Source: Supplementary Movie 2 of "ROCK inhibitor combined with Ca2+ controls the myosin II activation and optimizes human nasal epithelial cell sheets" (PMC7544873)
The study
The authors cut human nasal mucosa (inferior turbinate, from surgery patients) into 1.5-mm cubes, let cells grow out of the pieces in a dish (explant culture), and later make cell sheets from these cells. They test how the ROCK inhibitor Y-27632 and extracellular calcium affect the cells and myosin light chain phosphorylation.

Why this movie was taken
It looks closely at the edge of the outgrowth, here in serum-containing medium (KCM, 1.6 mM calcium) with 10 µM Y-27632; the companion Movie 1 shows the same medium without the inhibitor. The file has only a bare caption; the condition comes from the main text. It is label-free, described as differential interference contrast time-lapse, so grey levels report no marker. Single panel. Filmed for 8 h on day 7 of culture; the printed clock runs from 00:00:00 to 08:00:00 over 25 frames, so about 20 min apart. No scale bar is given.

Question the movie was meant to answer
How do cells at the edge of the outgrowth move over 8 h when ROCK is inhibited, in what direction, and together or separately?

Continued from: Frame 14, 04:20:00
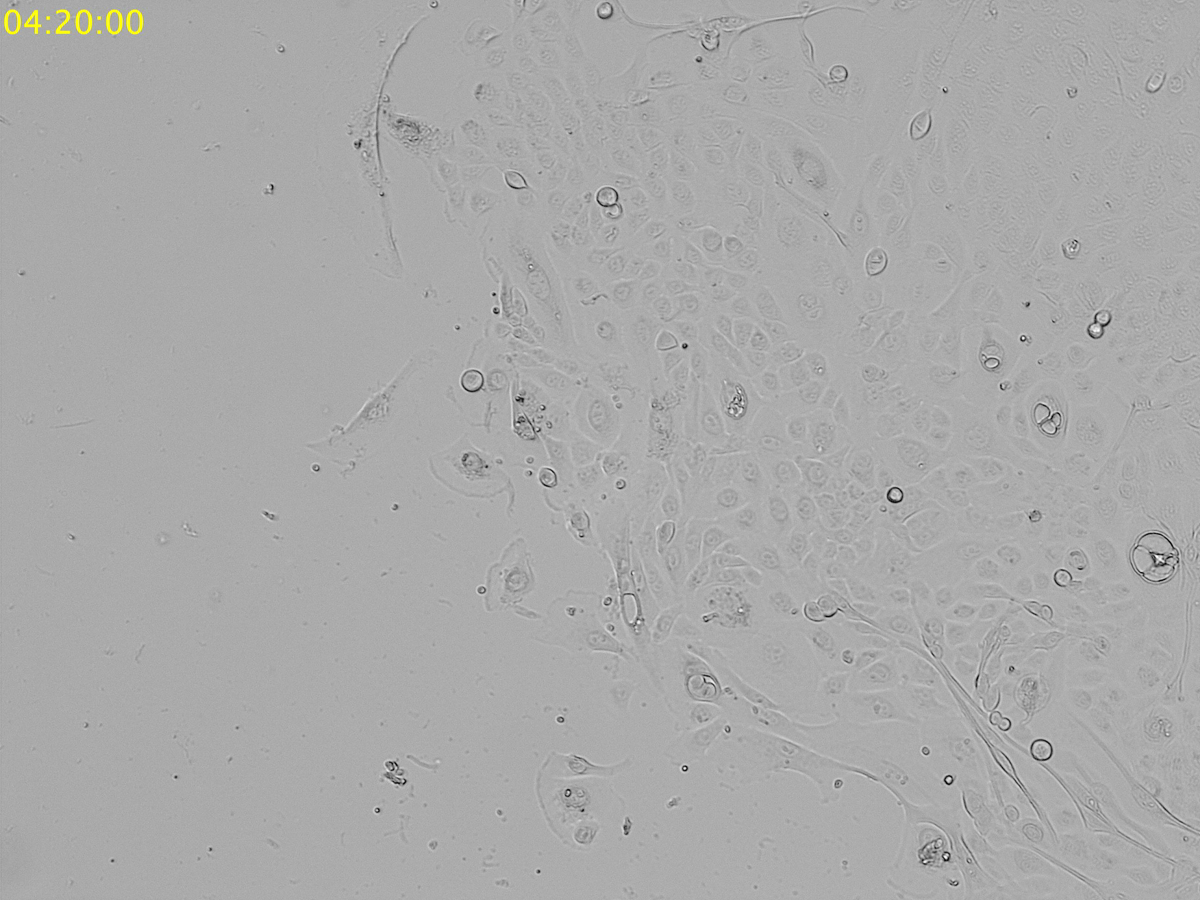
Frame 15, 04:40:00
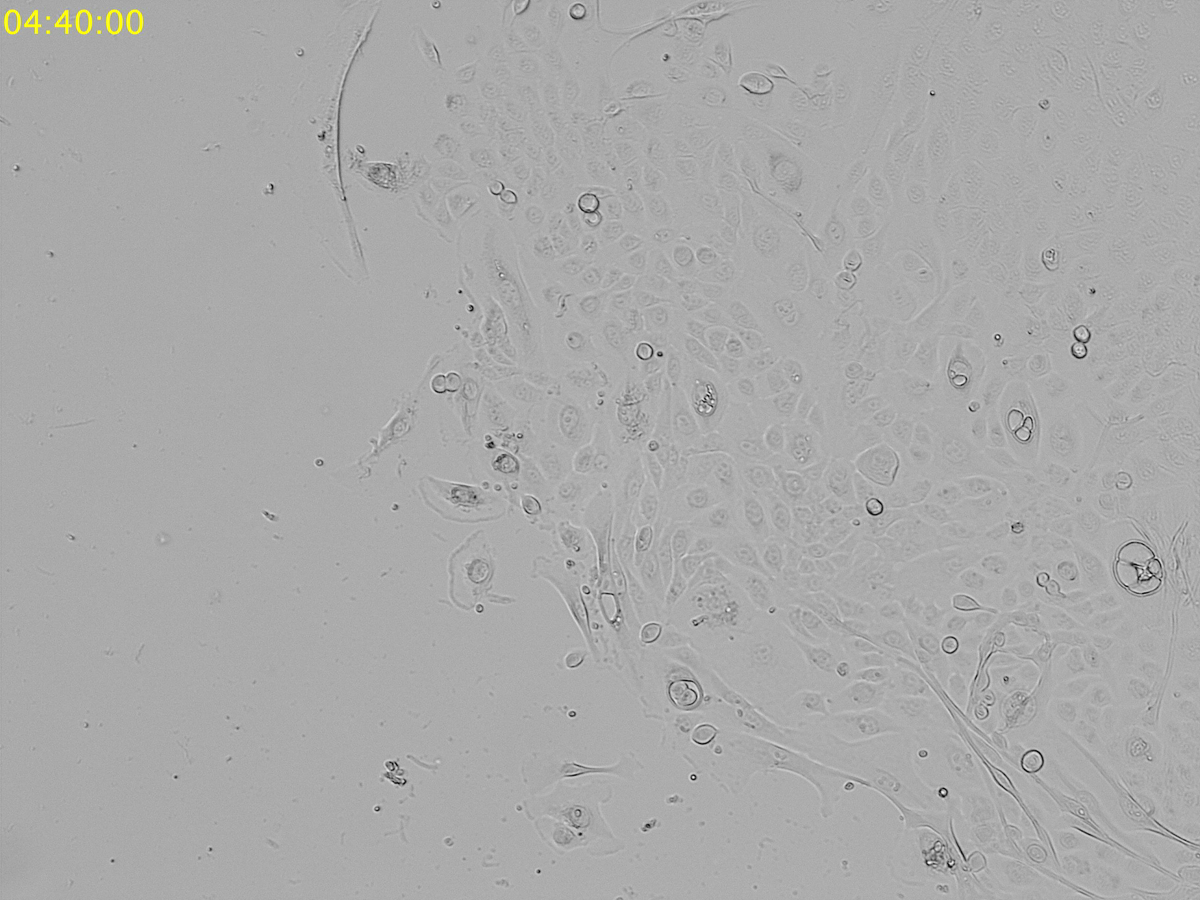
The outgrowth keeps its shared outward advance, with vacuolated followers again moving about one small cell's width, while division reaches the front rank. The rounded cell at the front, a triangular skirted crawler until about 03:40, is now a touching pair, so a border cell gives up its lamellipodium in order to divide. The former leader sits beside the pair, still narrow and undivided, so mitosis does not explain its own loss of protrusion; crowding or contact inhibition still might. A tapered cell near the upper border and a round interior cell have also become pairs.

Contacts at the margin are proving temporary. The dark granular cell no longer touches the polarised flat cell; it has moved along the margin while the flat cell continued outward, so no lasting junction held them. The dark skirted cell likewise travels along the margin, while the distant cell nears the sheet around the new pair.

At the lower border, one leader continues outward, but a skirted cell behind it narrows into a spindle. In the three-cell cluster, the small follower now lies at the outer side and the central cell's crescent lamellipodium is less distinct, perhaps suppressed by contact.

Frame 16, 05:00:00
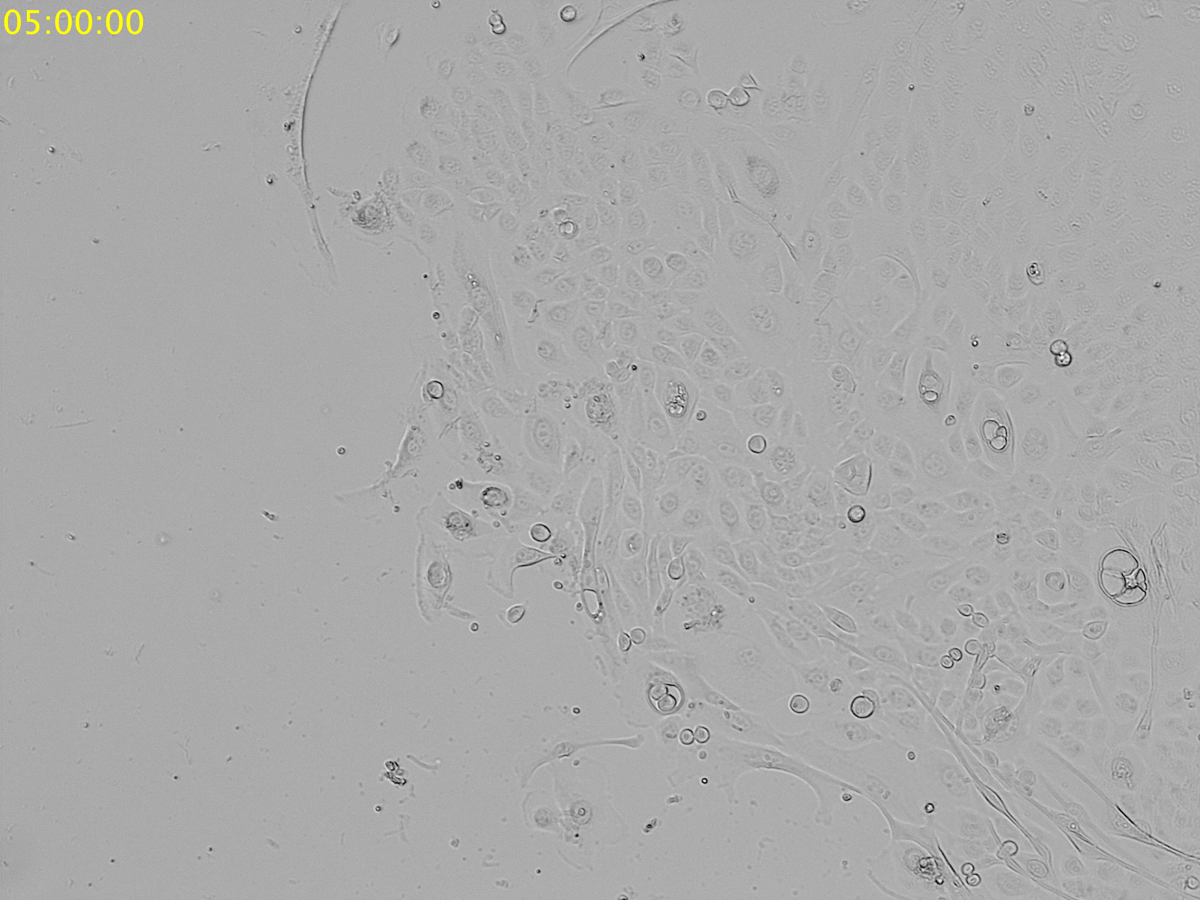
The outgrowth keeps its shared advance, with vacuolated followers again moving about one small cell's width, while dividing cells rapidly rejoin it. A round interior cell already appears as two flattening cells, so cleavage and early respreading can fit within about 20 minutes. Two earlier pairs are no longer round, and three more round cells, two of them at the lower border, have become pairs. Of the front-rank pair only one round body stands out; the other daughter may have flattened or lie beneath it.

Border cells also switch shape quickly. The spindle behind the lower leader has probably become a fan-shaped crawler, its long rear process released. In the cluster, another spindle now has an outward lamellipodium and trailing tail. The dark skirted cell loses its broad skirt as a compact dark neighbour approaches and extends a process, consistent with contact-induced retraction, though early rounding is possible. The distant cell's approach slows as it comes close to the front rank. The granular cell falls farther from the polarised flat cell, which still crawls outward.

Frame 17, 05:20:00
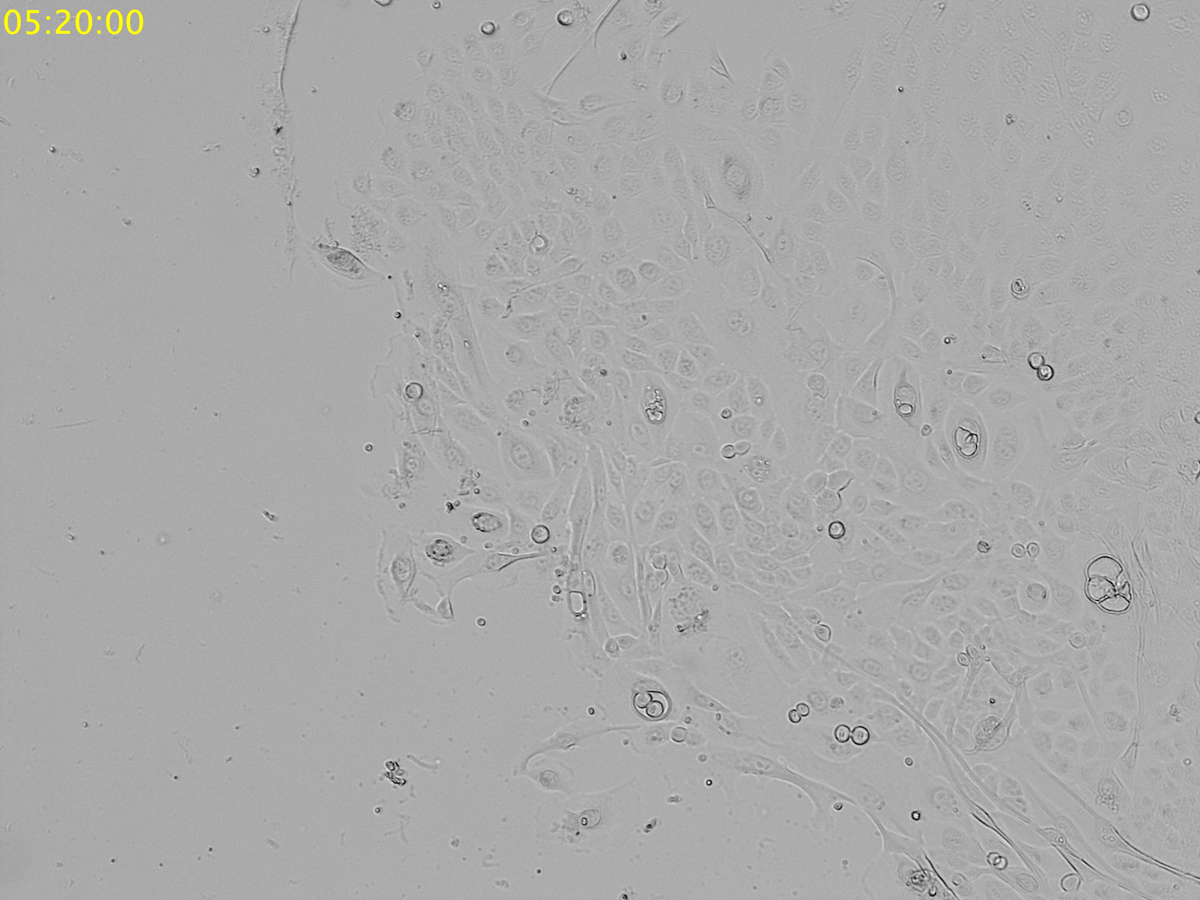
The sheet keeps its shared outward advance, with vacuolated followers moving about one small cell's width again, while divisions resolve at different stages. Two round cells at the lower border and one in the interior have become pairs, the interior one with a daughter already flattening. A pair near the upper border has lost its round shape, so its daughters have probably respread, whereas the small interior doublet remains round.

The lone cell that had crawled in from open dish now meets the advancing margin and stops, drawing in its outstretched process. The three-cell cluster is loosening: the small follower has left the central cell and now lies beside the neighbouring spindle, so their contact did not hold. The central cell's skirt looks fainter and narrower, and the spindle's front has narrowed too, so protrusion here is short-lived. The polarised flat cell moves outward while its rear straightens and its tails catch up, as adhesions release there. The two compact dark cells travel together along the margin, neither yet round, which weakens early mitosis as the reason the skirt was lost. The granular cell has probably elongated along the margin.

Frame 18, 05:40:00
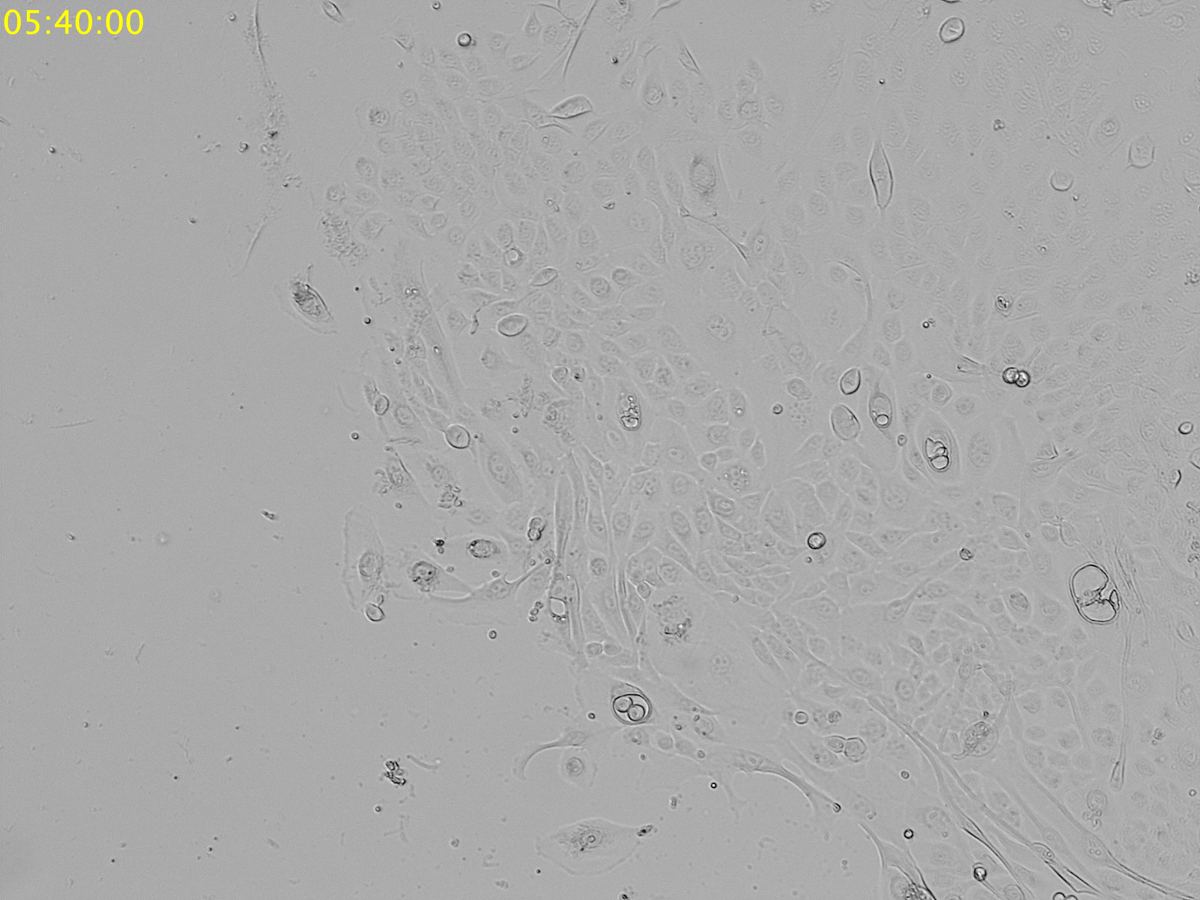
The sheet keeps its shared outward advance, with vacuolated followers again moving about one small cell's width, while a new group of its cells rounds up. Next to a vacuolated interior cell, one flat and one tapered cell have become bright-edged ovals, and several others round up elsewhere, including near the border. They are probably entering mitosis, when cells generally loosen adhesions and stiffen their cortex, though none has yet cleaved. Meanwhile the conspicuous pair at the lower border has flattened into touching cells, and the tapered interior pair has also lost its roundness, consistent with daughters respreading into the moving sheet.

Border cells continue to regroup. The cell that had come in from open dish reverses after meeting the margin and now moves outward with the front rank, suggesting that contact reset its polarity. The central cell of the former cluster is now a broad oval with a clear outline, while the small follower almost stops and the spindle's long rear process shortens. The polarised flat cell slightly outpaces the sheet, its tails no longer outstretched, so rear release continues. The two compact dark cells still travel mainly along the margin without rounding, which further weakens mitosis as the reason that skirt retracted.

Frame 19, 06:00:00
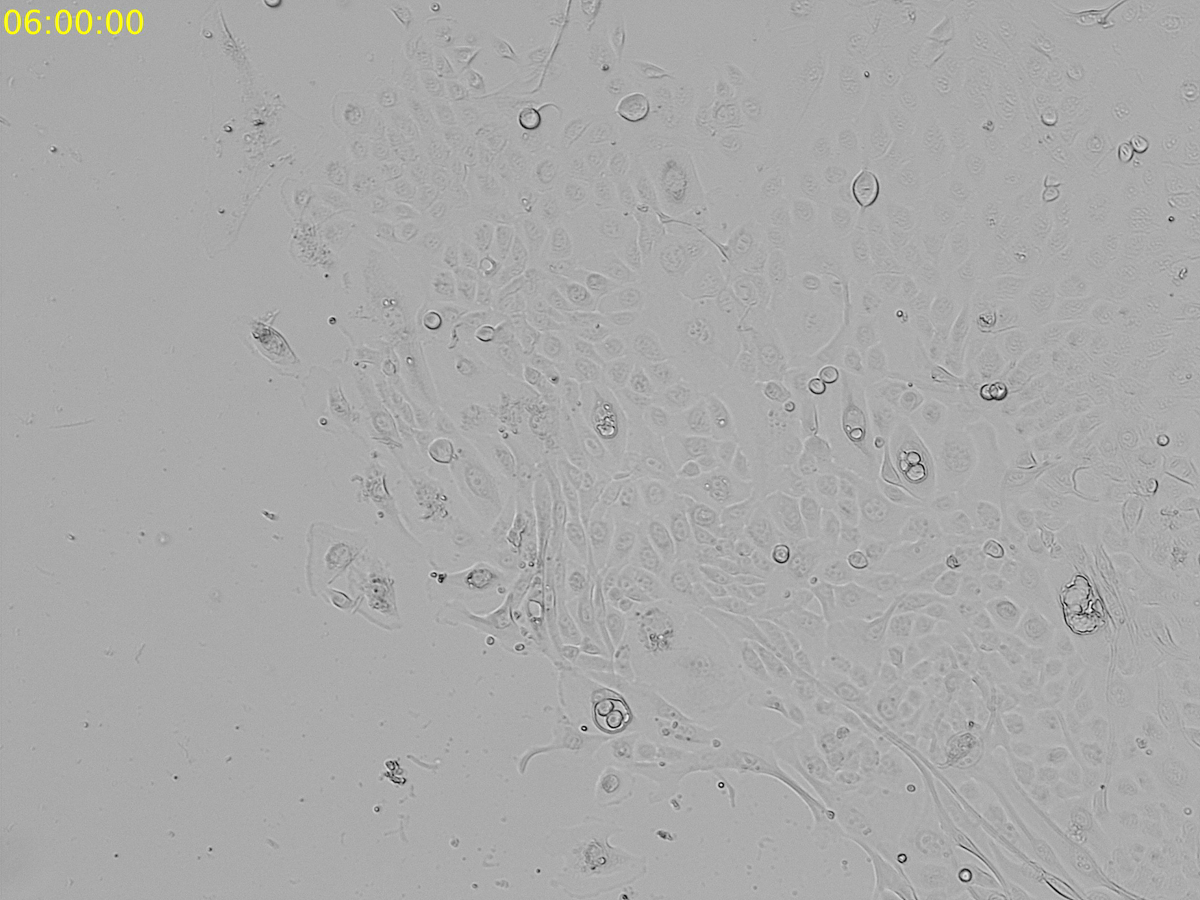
The sheet keeps its shared outward advance, with vacuolated followers shifting about one small cell's width again, and some of the cells that had rounded now divide. Beside a vacuolated interior cell, one of the two ovals is a touching pair, so it was mitotic; the other is no longer obvious as a round cell and its fate is unclear. Two more interior cells have become pairs, and a long tapered cell has rounded while keeping thin processes at both ends, probably retraction fibres. A deep cell's large vacuole has crumpled and broken into many small compartments while the cell keeps its overall size, so its contents are rearranging or degenerating rather than simply draining.

The two dark cells at the margin separate. One releases its rear link to a spindle cell, crawls outward at about twice the sheet's speed and abuts a skirted leader, with a small cell wedged between them. The spindle now spreads a lamellipodium into the vacated space. At the lower border, the small follower turns back and nears the sheet, and the broad oval flattens and loses its crisp outline. Border cells thus keep exchanging partners while the sheet advances.

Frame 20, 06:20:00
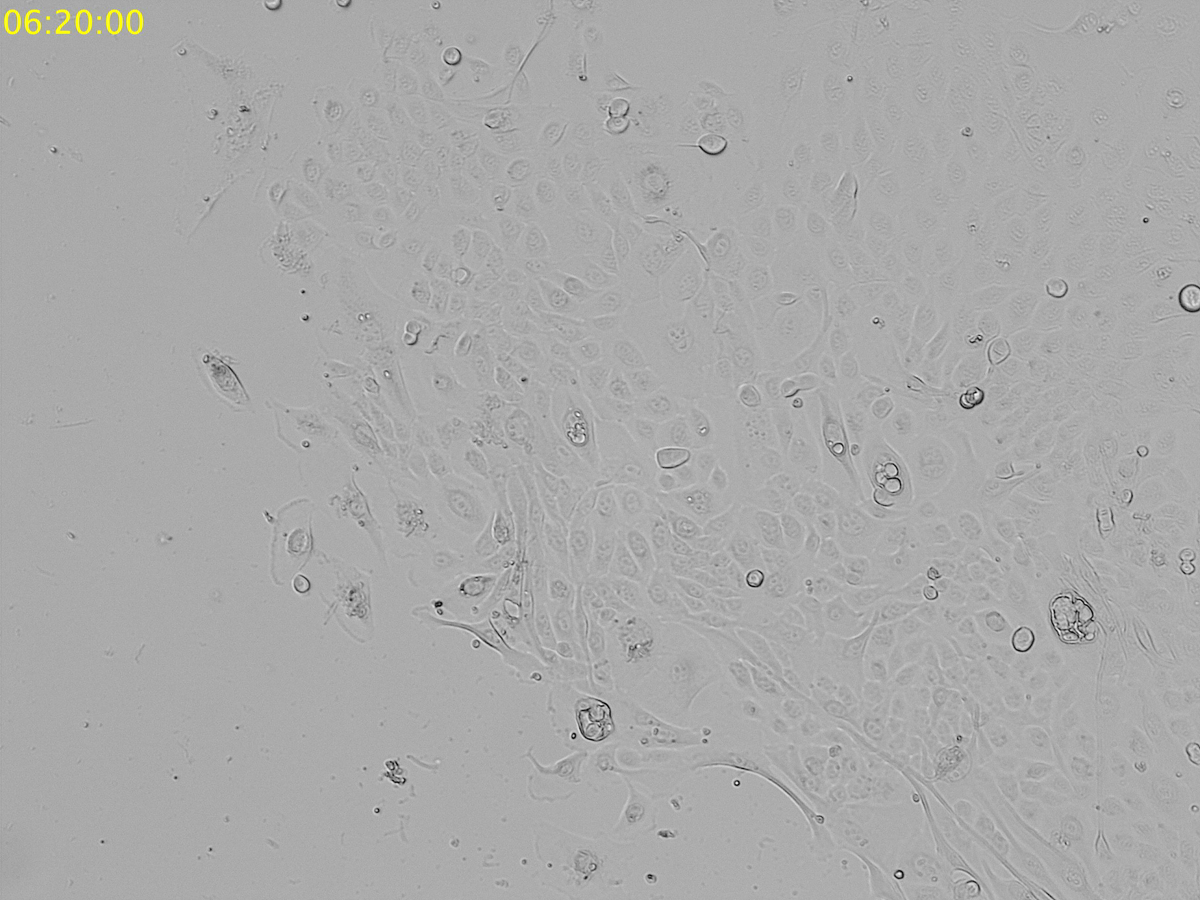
The sheet keeps its shared outward advance, with vacuolated followers again moving about one small cell's width, while border contacts prove temporary once more. The skirted leader pulls away from its granular neighbour at about twice the sheet's pace. The small cell between them goes with the leader and becomes round, so it may be losing adhesion or preparing to divide. Nearby, a spindle cell stretches its front into a long, narrow arm as an adjacent cell withdraws its outward process and becomes oval. At the lower border, a compact cell spreads into a tapered, adherent shape, showing that attachment is quickly remade.

Two round cells, one just behind the border, have become pairs, and one interior pair has flattened. The rounded cell with thin processes has lost its round shape, but its division was not caught. The crumpled vacuole is rounded again and divided into clear compartments, so it has been remodelled, not permanently burst.

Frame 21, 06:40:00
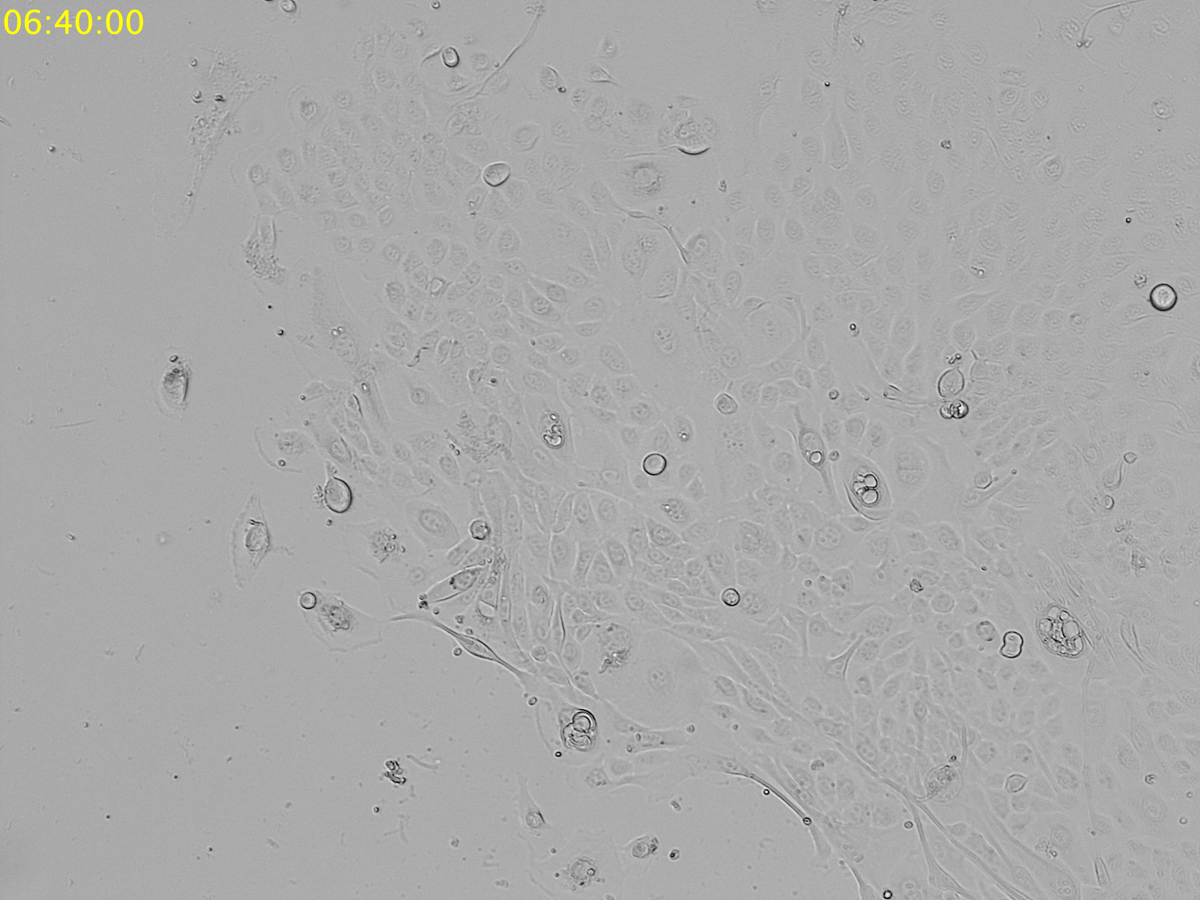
The sheet keeps its shared outward advance, with vacuolated followers again moving about one small cell's width, while cells at several stages of division travel with it. One round interior cell is now dumbbell-shaped, caught in cytokinesis: its equator is constricting, presumably through the actomyosin ring, so local contraction still seems to work in the inhibitor. At the border, the granular cell that came in from open dish and joined the front has withdrawn its long tail into a bright-edged oval, and several other cells round up, probably for mitosis. A pair near the upper margin has lost its round outline, consistent with daughters respreading.

Front cells keep separating. The skirted leader crawls outward faster than the sheet and narrows from a fan to a lens shape, while the dark cell ahead moves about twice the sheet's pace. The small round cell sits on the granular neighbour, so its travel with the leader, noted earlier, did not last; it may be loosely attached. The long-armed spindle thins, and its tip now nearly reaches that neighbour's rear.

